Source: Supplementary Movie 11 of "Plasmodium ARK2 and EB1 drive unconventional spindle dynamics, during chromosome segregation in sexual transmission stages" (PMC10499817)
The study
The authors tag ARK2 and EB1 in the rodent malaria parasite Plasmodium berghei, film them in the stages that develop in the mosquito, and test what happens when each is reduced or deleted. During male gametogony, an activated gametocyte replicates its genome from 1N to 8N in about 8 min, without nuclear division between rounds.

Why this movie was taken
It is part of the basic description of where EB1 is in living male gametocytes. The parasite carries GFP fused to EB1 at its own gene locus, with no mutant or drug treatment. Green is EB1-GFP; blue is DNA, stained with Hoechst in the paper's matching live images (not labelled in the movie). It is a single-panel, widefield time lapse (63x oil objective) of one gametocyte, activated in ookinete medium for 2 to 3 min. There are 13 frames; the frame interval and scale are not stated for this file, and no clock is printed.

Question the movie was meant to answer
How is EB1-GFP distributed relative to the DNA at this stage, and does its distribution change over time?

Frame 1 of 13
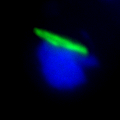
A male gametocyte, once activated in the mosquito, must make eight flagellated gametes within minutes. It replicates its genome three times inside an intact nuclear envelope, building spindles in each round without dividing the nucleus. In earlier work, a microtubule-organising centre spanning the envelope couples intranuclear spindle poles to cytoplasmic basal bodies, which template the axonemes (PMC8789139). In many eukaryotes EB1 tracks growing plus ends as moving comets, but EB1 of the related parasite P. yoelii binds along whole spindle microtubules and does not track ends (PMC10199041). Because the GFP is fused at EB1's own locus, the movie can show which behaviour fits here, and whether EB1 redistributes as the spindle works.

At this moment EB1 is concentrated on one straight, rod-like array lying along one flank of the DNA, with only a faint haze over the DNA itself. That fits an extended spindle decorated along its length. The array spans the DNA's width and overshoots it at one end; its uneven brightness and slight side bulge suggest several overlapping microtubule bundles. An axoneme is unlikely, given the close contact with DNA and because P. yoelii EB1 stays off axonemes. The DNA remains one broad mass with no clear split into two sets; the faint lobe near one rod end may be nuclear DNA out of focus. A single spindle 2 to 3 min after activation suits the first replication round, although a second spindle outside this focal plane cannot be excluded.

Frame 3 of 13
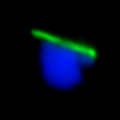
The spindle is probably elongating. The EB1-coated array lengthens by about a fifth, in two similar steps, while becoming slimmer. The side bulge merges into the rod and a weaker zone appears near its middle, as expected if two overlapping half-spindles slide apart and leave fewer microtubules at the centre. Microtubule growth could add length too, and tilting into the focal plane could explain part of the gain, though less readily the thinning at the centre.

EB1 also redistributes. Its brightest stretch shifts outward and becomes a compact spot at one end, over the small DNA lobe. That end is probably a pole, where EB1 may be gathering on microtubules near kinetochores, but neither is marked here. EB1 still coats the whole array, so it is not behaving as separate plus-end comets.

The DNA remains one main mass with its side lobe, so the array is lengthening without visible separation of the bulk genome, and any chromatid segregation remains unresolved.

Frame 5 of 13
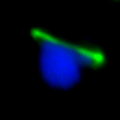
The spindle is now probably in an anaphase-like stage, with its two halves drawing apart and EB1 gathering at both poles. The array lengthens by a further seventh or so, and its middle narrows to a faint strand while a second, weaker focus forms at the opposite end. Most of the gain is at the brighter end, which moves outward past the DNA lobe; the other end barely shifts relative to the DNA.

The central loss is informative. In many eukaryotes, anaphase EB1 marks growing plus ends in the midzone, yet here the midzone is depleted. Since EB1 of the related P. yoelii coats microtubules along their whole length (PMC10199041), the simplest reading is that fewer microtubules now cross the middle, though EB1 could also leave microtubules that remain. In other work the kinetochore protein NDC80 also goes from a bridge to two short rods and then two foci in these gametocytes (PMC7340582), so kinetochores may be moving poleward with these halves. Without a kinetochore marker, this remains inference. The halo at the brighter pole could be EB1 microtubules spreading around it or out-of-focus light.

The bulk DNA still does not divide, so the spindle is reorganising without visibly splitting the genome mass.

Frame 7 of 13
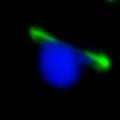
The spindle's two halves are now nearly separate, consistent with late anaphase-like elongation. The EB1 array gains a bit more than a tenth in length, again mostly through outward travel of the brighter pole. The bare gap between the halves widens by more than the whole span grows, and the brighter half becomes shorter, so two things are happening: the poles move apart, and EB1 draws back from the middle toward them. The central third's share of the spindle's EB1 falls by about half. Sliding apart of half-spindles explains the elongation, while shortening or loss of microtubules near the centre could explain the retreat. Microtubules may still span the gap without EB1, so this loss does not prove that the spindle has been severed.

The poles also broaden. EB1 flares to both sides of the brighter focus, and the opposite end splays into a short fork, so its earlier focus has loosened rather than continuing to compact. In P. yoelii, each half-spindle is an umbrella of EB1-coated microtubules radiating from one pole (PMC10199041), which could look like this from the side, but defocus could contribute.

The main DNA mass stays undivided, and the brighter pole moves farther beyond the small lobe.

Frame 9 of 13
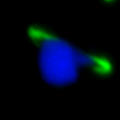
The spindle's elongation is slowing while its separated halves reorganise. The full EB1 span gains only about 5%, and the strand between the halves is now barely detectable. The brighter half's inner tip retreats poleward faster than its outer end advances, so this EB1-coated half shortens. Shortening kinetochore microtubules could do this, as could EB1 leaving their inner ends; the opposite half shows no clear shortening.

At the brighter pole, the compact focus opens into two unequal arms that meet at the outer end, and the opposite fork also widens. Part of the earlier halo was therefore probably a second bundle rather than only defocused light. The arms may be microtubules fanning from one pole, or early arrays around duplicated poles, but their shared apex does not yet show two separate spindles.

The DNA lobe still reaches toward the brighter half and remains joined to the main mass. Some chromatin may follow that pole, but the bulk genome is still undivided.

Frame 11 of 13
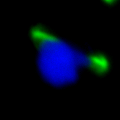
The spindle has stopped elongating, and its separated halves are now settling back while their EB1 arrays spread sideways. The full EB1 span shrinks by roughly 8% over two successive steps, with both outer ends moving toward the DNA. The shortening begins while a faint strand still joins the halves, so it does not wait for that strand to vanish. The strand is no longer seen at the end of this interval, but the faint EB1 haze over the DNA is shown darker here too, so a weak remnant could be hidden. If midzone microtubules had been pushing the poles apart, their weakening could let a stretched nuclear envelope recoil. Tilting out of the focal plane could also shorten the apparent span.

At the brighter pole, EB1 keeps a short bright bar but spreads to both sides of it, and the second arm blurs into a broad fan. The opposite half keeps its main bar and a fainter arm along the DNA edge. Each may be one half-spindle fanning from its pole, or early microtubules for the next round, but two new spindles are not resolved.

The DNA lobe pulls back slightly with its pole, suggesting some attachment, while the bulk genome stays undivided.

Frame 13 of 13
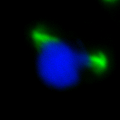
The spindle's two halves have nearly stopped settling back. The EB1 span loses only about another 3–4%, their outer ends hardly move relative to the DNA, and no EB1 strand is seen between them even though the faint nuclear haze is visible again, so the middle really has lost its EB1 in this plane. The slow shortening fits a loss of outward force, though tilt remains possible.

At the brighter pole, a short arm now stands out on the side away from the bulk DNA, meeting the main bar at the outer end. It is a different arm from the earlier one, which lay on the side facing the bulk DNA and is now only a diffuse fan. The opposite half keeps its own wedge, with a bar and a fainter arm meeting at an outer apex. Bundles spreading to both sides of one apex suit the umbrella of microtubules described for each half-spindle in P. yoelii (PMC10199041). Early arrays for the next round remain possible, but no two new spindles have formed.

The bulk DNA keeps its shape, still undivided and linked by the faint lobe to the brighter pole. Over the movie, EB1 goes from one spindle-long rod to two separated arrays, without visible comets. The poles therefore separate without any visible division of the bulk genome.

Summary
A male gametocyte replicates its genome repeatedly inside one intact nucleus, and a spindle must sort the copies each round. In this cell, EB1-GFP reports the spindle's microtubules. Times can be given only as frame numbers, because the interval is unstated.

In frame 1, EB1 coats one rod along the flank of the DNA. From frames 1 to 5 the array lengthens and thins at its centre, while EB1 concentrates at both ends, one brighter. By frame 7 two EB1-rich halves are nearly separate, because the poles move apart and EB1 also draws back from the middle. Around frame 9 the span peaks, over half longer than at the start, and the connecting strand is almost gone. This fits half-spindles separating as in anaphase, although no kinetochore or pole marker confirms it in this cell.

From frames 9 to 13 the halves splay into fans and draw back slightly, perhaps because outward force is lost. The bulk DNA stays one mass throughout, with a lobe reaching toward the brighter pole.

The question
EB1 lies along one side of the DNA as a continuous, spindle-like rod (frame 1), then becomes two arrays at opposite ends of that side (frames 7 to 13), one overlapping the DNA edge and the brighter one beyond the lobe. Its distribution therefore clearly changes: the middle is depleted by frames 5 to 7, and the ends become foci that later broaden into fans. Separate moving comets are not visible, though this sampling could miss them; EB1 of the related P. yoelii likewise binds along whole microtubules instead of tracking their ends (PMC10199041).

The movie answers the question clearly for EB1 relative to bulk DNA in this one cell. It answers only partly what EB1 is bound to, since microtubules, kinetochores and poles are unmarked. A single spindle at 2 to 3 min suits the first replication round, but the movie does not prove it. Timing and chromatid segregation cannot be determined.

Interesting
1. The two poles differ: one stays brighter, travels farther and has the DNA lobe beside it. It could hold more microtubules or face less resistance, and the lobe could be chromatin it pulls. Confidence is moderate for the asymmetry and low for its cause, because focus could contribute. Test with three-dimensional imaging of EB1, tubulin and NDC80 in many cells.

2. The separated arrays fan into arms that meet at an outer apex (frames 9 to 13), and another cell in the study also ends with splayed, V-shaped halves. The likeliest reading is an umbrella of microtubules radiating from each pole, as expansion microscopy shows for half-spindles in P. yoelii (PMC10199041). Early spindles for the next round are possible, with low confidence, since none forms here. Test with longer filming with a pole marker, or expansion microscopy of fixed cells.

3. The span shortens from frame 10, while a faint EB1 strand still joins the halves, so any loss of outward force begins before that strand is gone. A stretched nuclear envelope may be recoiling. One of two spindles in another cell of the study also shortens by about 5% from its peak, starting before its bridge breaks; the other shows no clear change. Confidence is low, because tilt could also shorten the span. Test with an envelope marker in three dimensions, and by laser-cutting the midzone during elongation: early recoil would support stored tension.

